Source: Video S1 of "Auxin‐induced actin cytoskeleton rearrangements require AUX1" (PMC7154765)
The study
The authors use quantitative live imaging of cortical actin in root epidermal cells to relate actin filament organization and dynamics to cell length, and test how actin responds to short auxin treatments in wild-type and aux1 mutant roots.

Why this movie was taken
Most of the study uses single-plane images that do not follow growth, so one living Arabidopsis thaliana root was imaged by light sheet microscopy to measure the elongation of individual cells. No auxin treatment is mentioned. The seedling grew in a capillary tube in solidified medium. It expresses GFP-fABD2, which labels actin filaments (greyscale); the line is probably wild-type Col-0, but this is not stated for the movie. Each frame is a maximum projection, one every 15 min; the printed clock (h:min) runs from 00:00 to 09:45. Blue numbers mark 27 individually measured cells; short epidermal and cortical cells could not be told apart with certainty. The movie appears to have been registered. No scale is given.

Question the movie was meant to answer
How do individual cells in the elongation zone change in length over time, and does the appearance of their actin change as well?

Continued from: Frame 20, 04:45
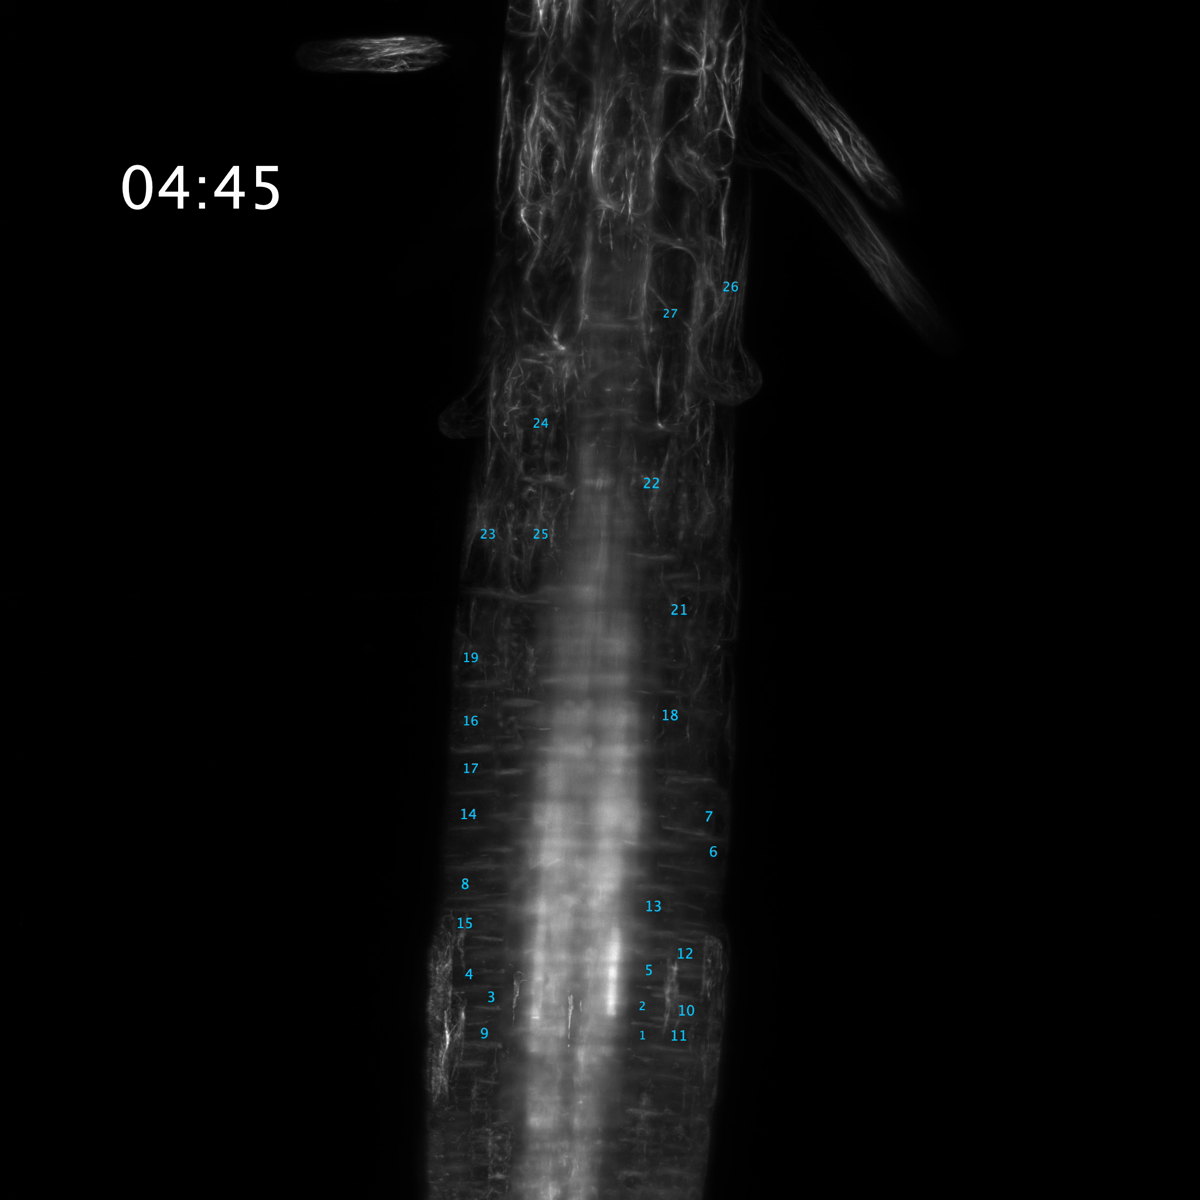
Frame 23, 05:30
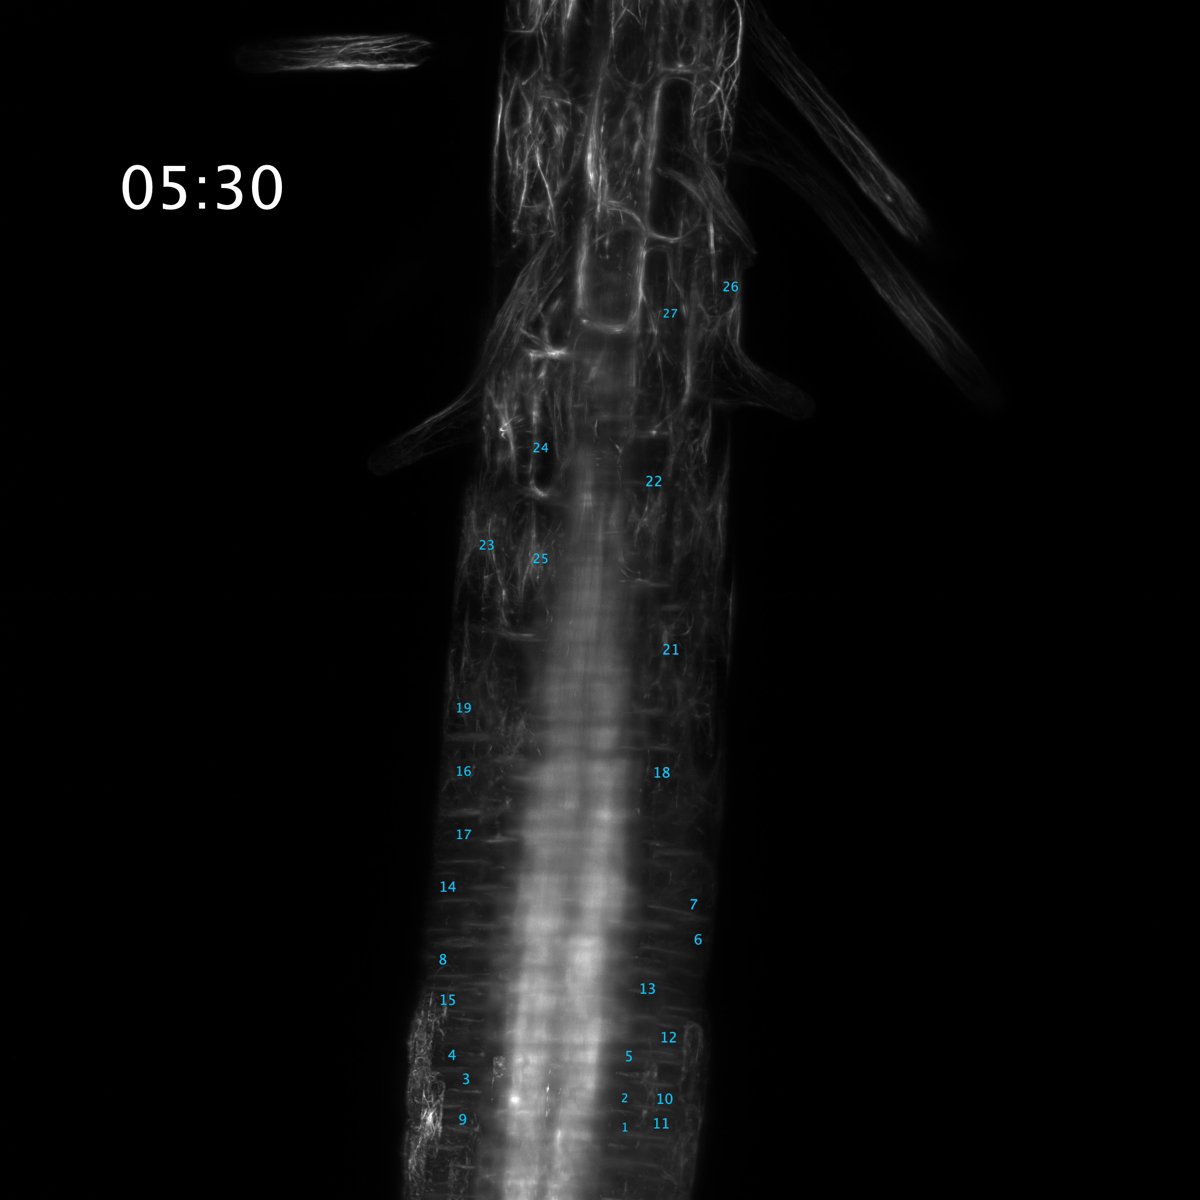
The elongation zone is now losing cells at its shootward edge while recruiting them tipward, with the tip still advancing near its fastest rate. Between end walls, cell 27 gains only about 5% in 45 min and the hair base of cell 26 stays fixed, so this oldest tissue is nearly finished. Cells 24, 22 and 25 still gain about 11, 14 and 17%; cell 22's fixed label hides its growth. The strongest stretching has shifted to 18–7, roughly 20–30%. Cells 13–1 and 15–9, previously carried, lengthen by perhaps 7–9%, near measurement precision.

On both flanks, the new domes have become tapered hairs. In the longer one, actin strands run from the parent cell into the shaft, a plausible route for vesicles. Longitudinal strands strengthen around cells 24 and 25, and finer ones appear near 21 and 19, again following elongation tipward. The star-like focus persists in the flank cell that was probably cell 20.

The bright stele segment breaks up and fades by 05:30. Cytoskeletal dismantling in maturing protophloem could explain this, but so could movement out of focus.

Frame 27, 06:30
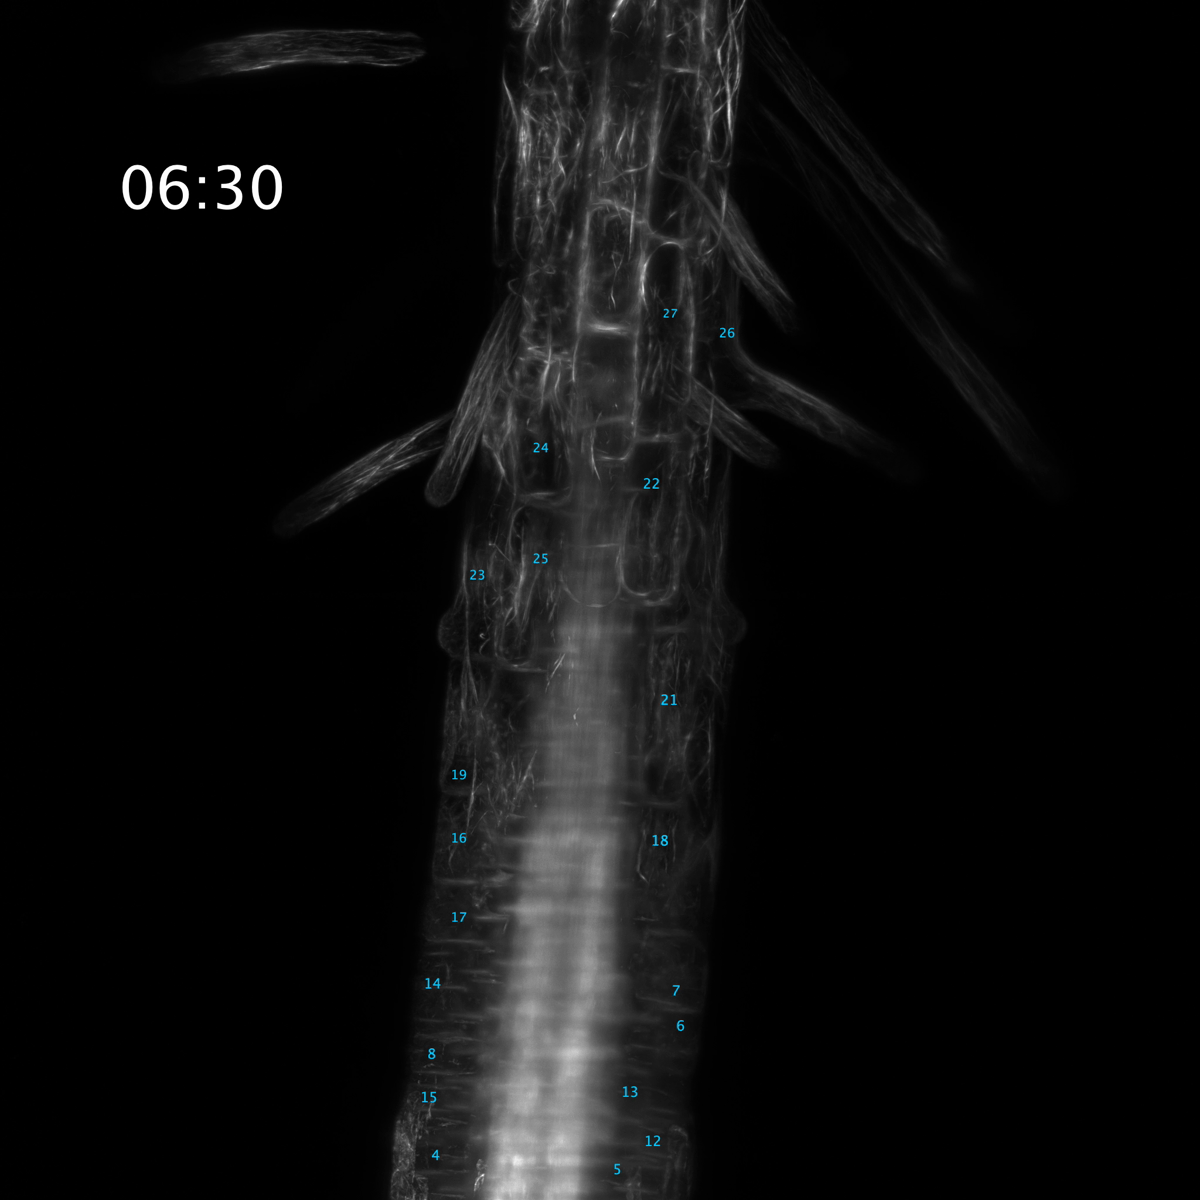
The root is handing rapid elongation on to younger cells as older ones start hairs. Between end walls, cell 27 no longer lengthens and cell 24 gains only about 4% in this hour, cell 22 about 10% and cell 25 about 23%. Cells 7–13 spread by about 20%, so yielding now reaches tissue that was recently carried, though 18–7 slows to about 14%. The tip's advance has begun to fall from its peak.

New hair bulges appear on both flanks by 06:15, one at cell 23's tipward end and one, opposite, in the flank cell that held the star-like actin, while more shootward hairs lengthen. Actin now outlines cell 22 as a long loop, perhaps cortex pressed against the wall by a large vacuole, although focus may contribute. Longitudinal strands strengthen around 19 and 21 and appear finely at 18; shorter cells keep mainly end-wall bands. Growth carries cells 1–3 and 9–11 out of view.

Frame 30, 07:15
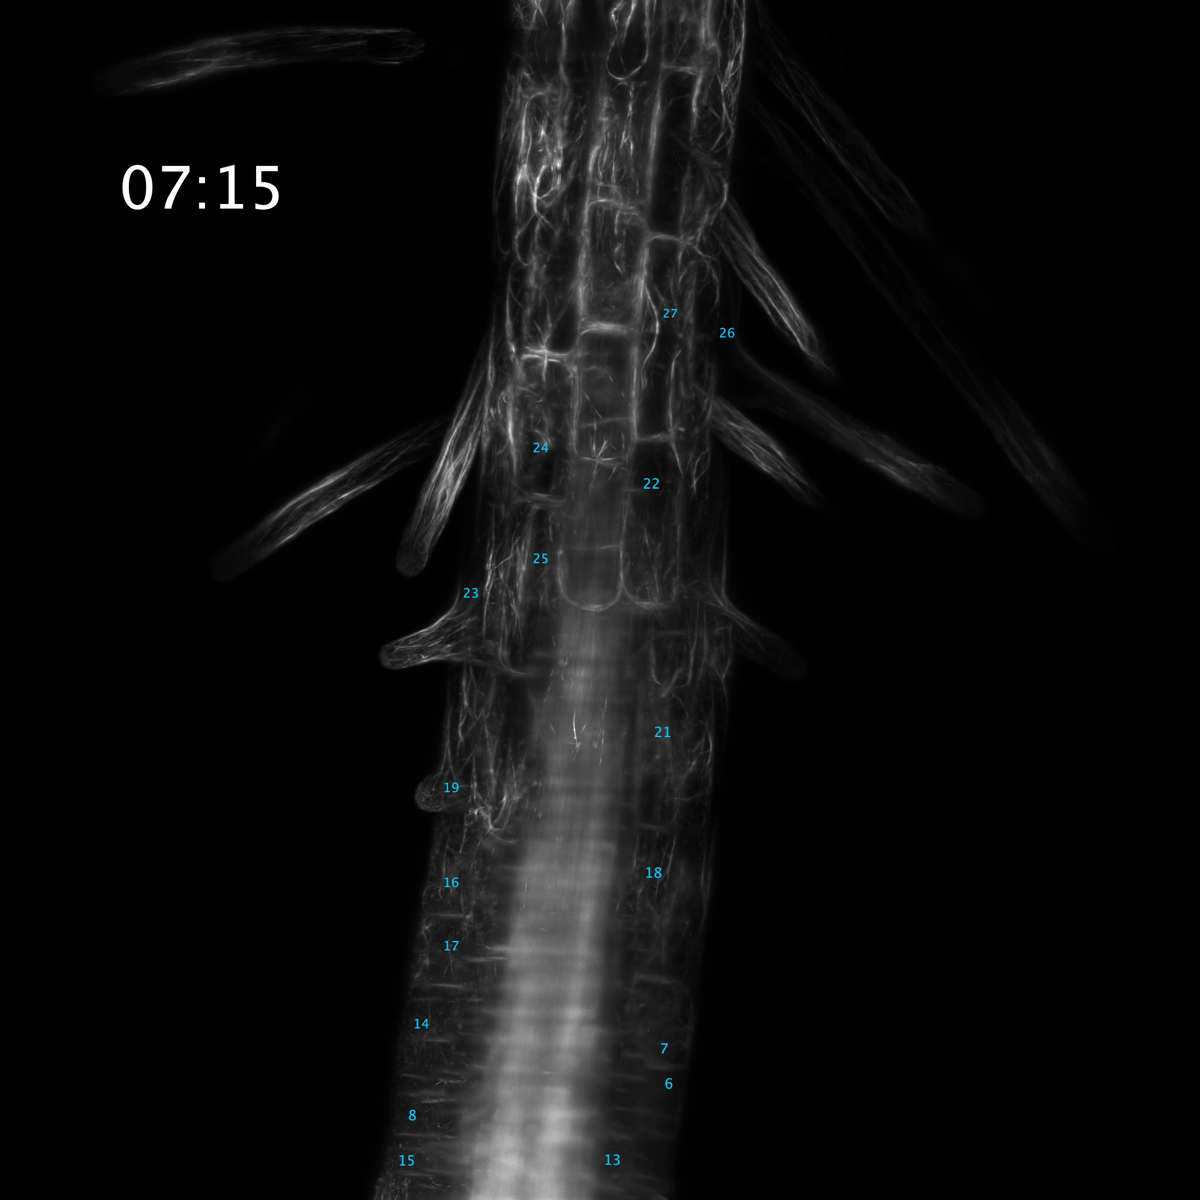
The root is moving its growth zone further tipward, and cells 22, 24 and 25 now appear finished: their end walls hold position, whereas cell 22 lengthened by about 10% and cell 25 by over 20% in the previous hour. Stretching continues below them, with cell 21 gaining only several percent between its end walls. Spacing grows more for cells 18–7 (about 17%), 17–14 (18%) and 14–8 (nearly 30%, less certain). Cells 7–13 gain about 9%, while 8–15 are mostly carried. Label 16 jumps relative to its neighbours, probably repositioned.

The paired bulges near 23 become tapered hairs by 07:00 while their bases barely move, so tip growth takes over as axial growth ends. Actin strands fan from the parent cell into the flank hair beside 23. A new bulge appears near cell 19 by 06:45, carrying hair initiation tipward.

Strands thicken around 23–25 and curl near 21. Star-like actin at an end wall above 24, present since about 05:30, and newer foci in a central cell may mark cytoplasmic strands converging, though this is a guess.

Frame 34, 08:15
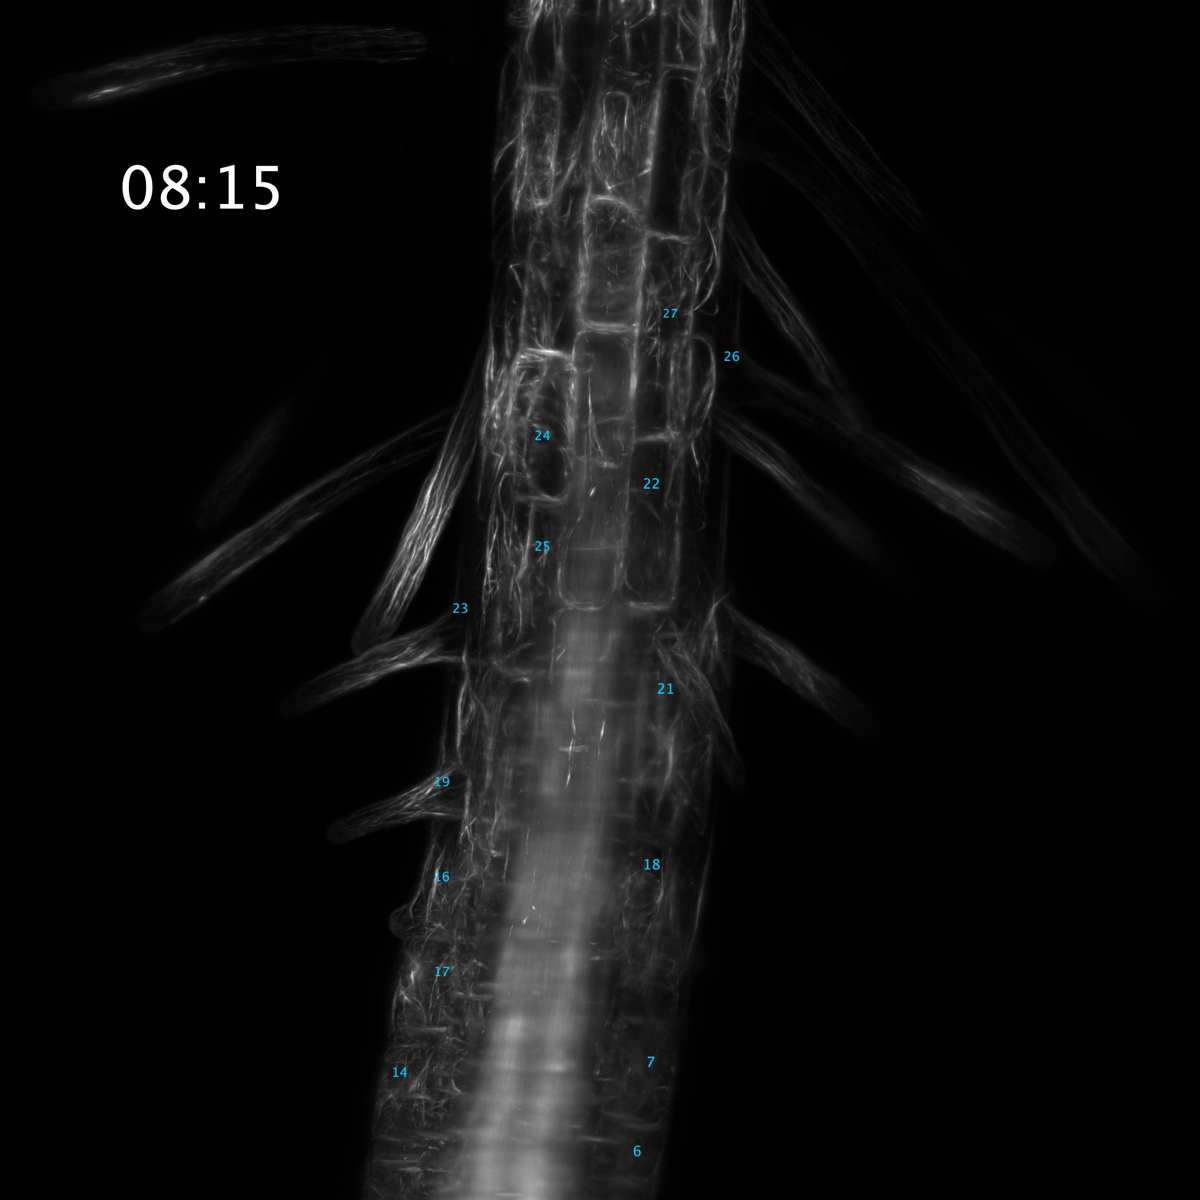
The root is now drawing most of its elongation from cells that were still short a few hours ago, as the tissue down to about cell 18 nearly stops. Cells 22 and 24 keep their end walls in place, and cell 19's hair base barely moves. Below them, spacing grows by about 12% for 18–7 and 29% for 17–14, while cells 14 and 6 continue tipward. Labels 21 and 16 shift shootward and were probably repositioned, so I do not use their spacings.

Hair initiation follows this slowdown: cell 19's bulge becomes a tapered hair, a new bulge appears between 16 and 17 by 07:45, and another hair with lengthwise actin emerges near 21 by 08:15. Older hairs keep lengthening.

Fine strands now mix with the end-wall bands around 17 and 14. Actin outlines cell 24 as a loop, as in 22 earlier, plausibly cortex pressed outward by a large vacuole. The focus above 24 keeps radiating strands until about 08:00 and then weakens, so it lasts for hours, while a cross-shaped focus forms in the central file. A sharp star-like focus also forms in the flank cell between 18 and 7 at 07:30–08:00, resembling those in cells that later made hairs.

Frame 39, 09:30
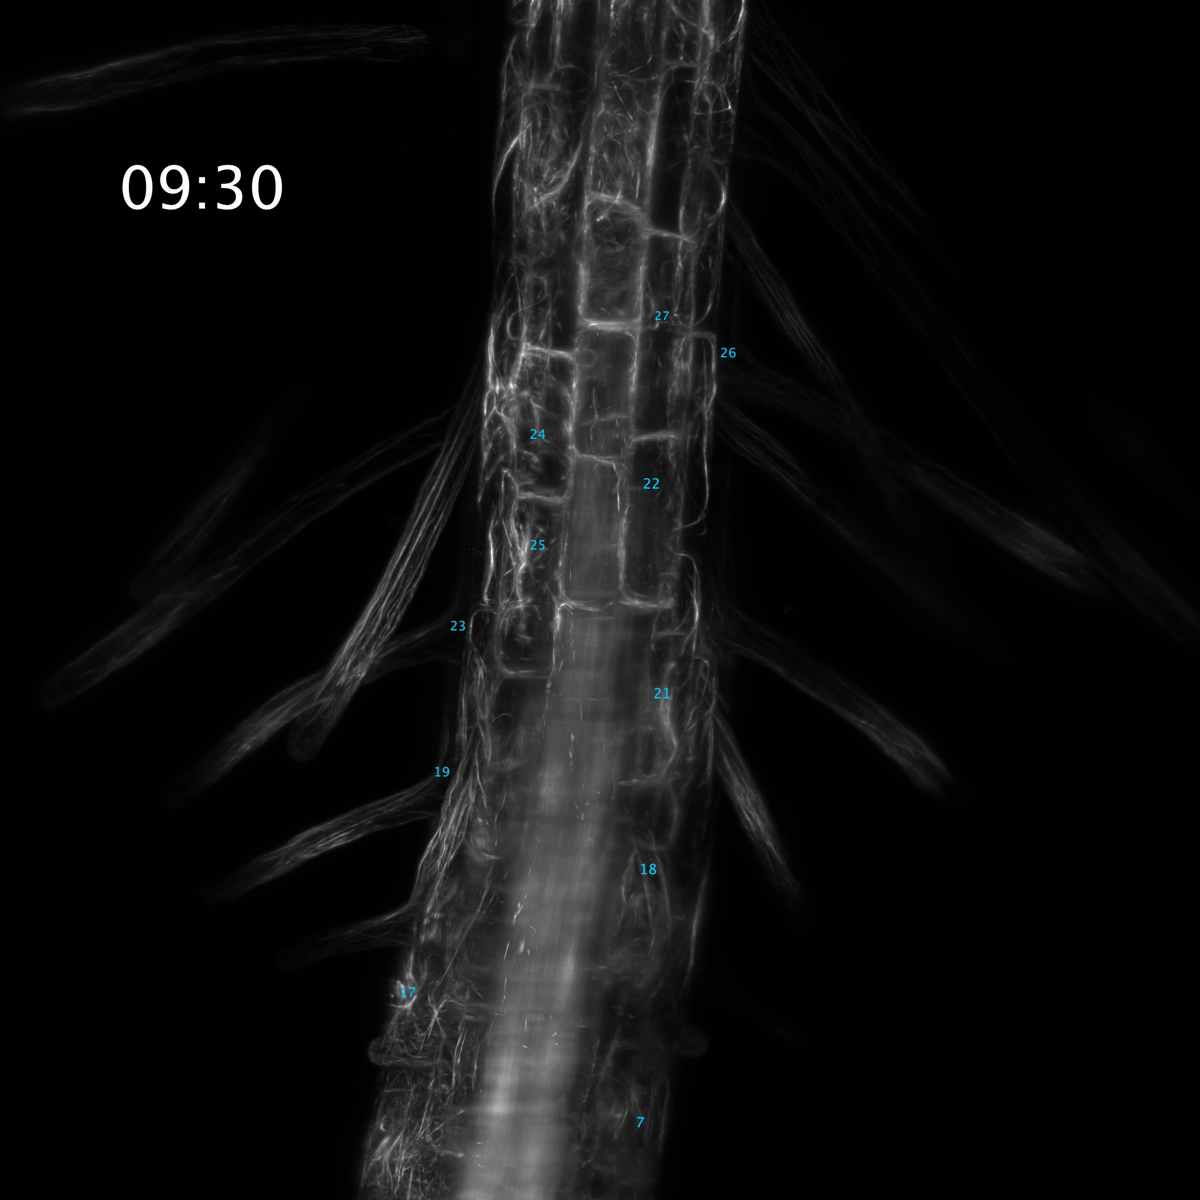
The root keeps passing rapid elongation to younger cells while everything down to about cell 18 has become fixed in length. The end walls of 22, 24 and 25 hold position and 18 barely shifts, yet 18–7 widens by about 28%, fastest early on, and cell 7 itself lengthens by about a quarter. Cells 17–14 gain roughly 20% by 09:00; the end wall just tipward of 17 then only creeps, so its file is probably stopping. Cells 6 and 14 are carried out of view.

Hair formation follows this front. The bulge between 16 and 17 grows into a slender hair, cell 19's hair roughly doubles in length, and new bulges appear by 09:15 just tipward of 17 and, on the opposite flank, in the cell between 18 and 7 that held a star-like focus at 08:00.

Longitudinal actin bundles become prominent from 19 toward 17, and denser oblique strands fill the spaces between end walls near where 14 had been. Star-like actin beside 17, faint at 08:30, becomes intense by 09:00 in the cell that bulges, perhaps cytoplasmic strands gathering around its nucleus. The central cross-shaped focus has gone, so that convergence was transient.

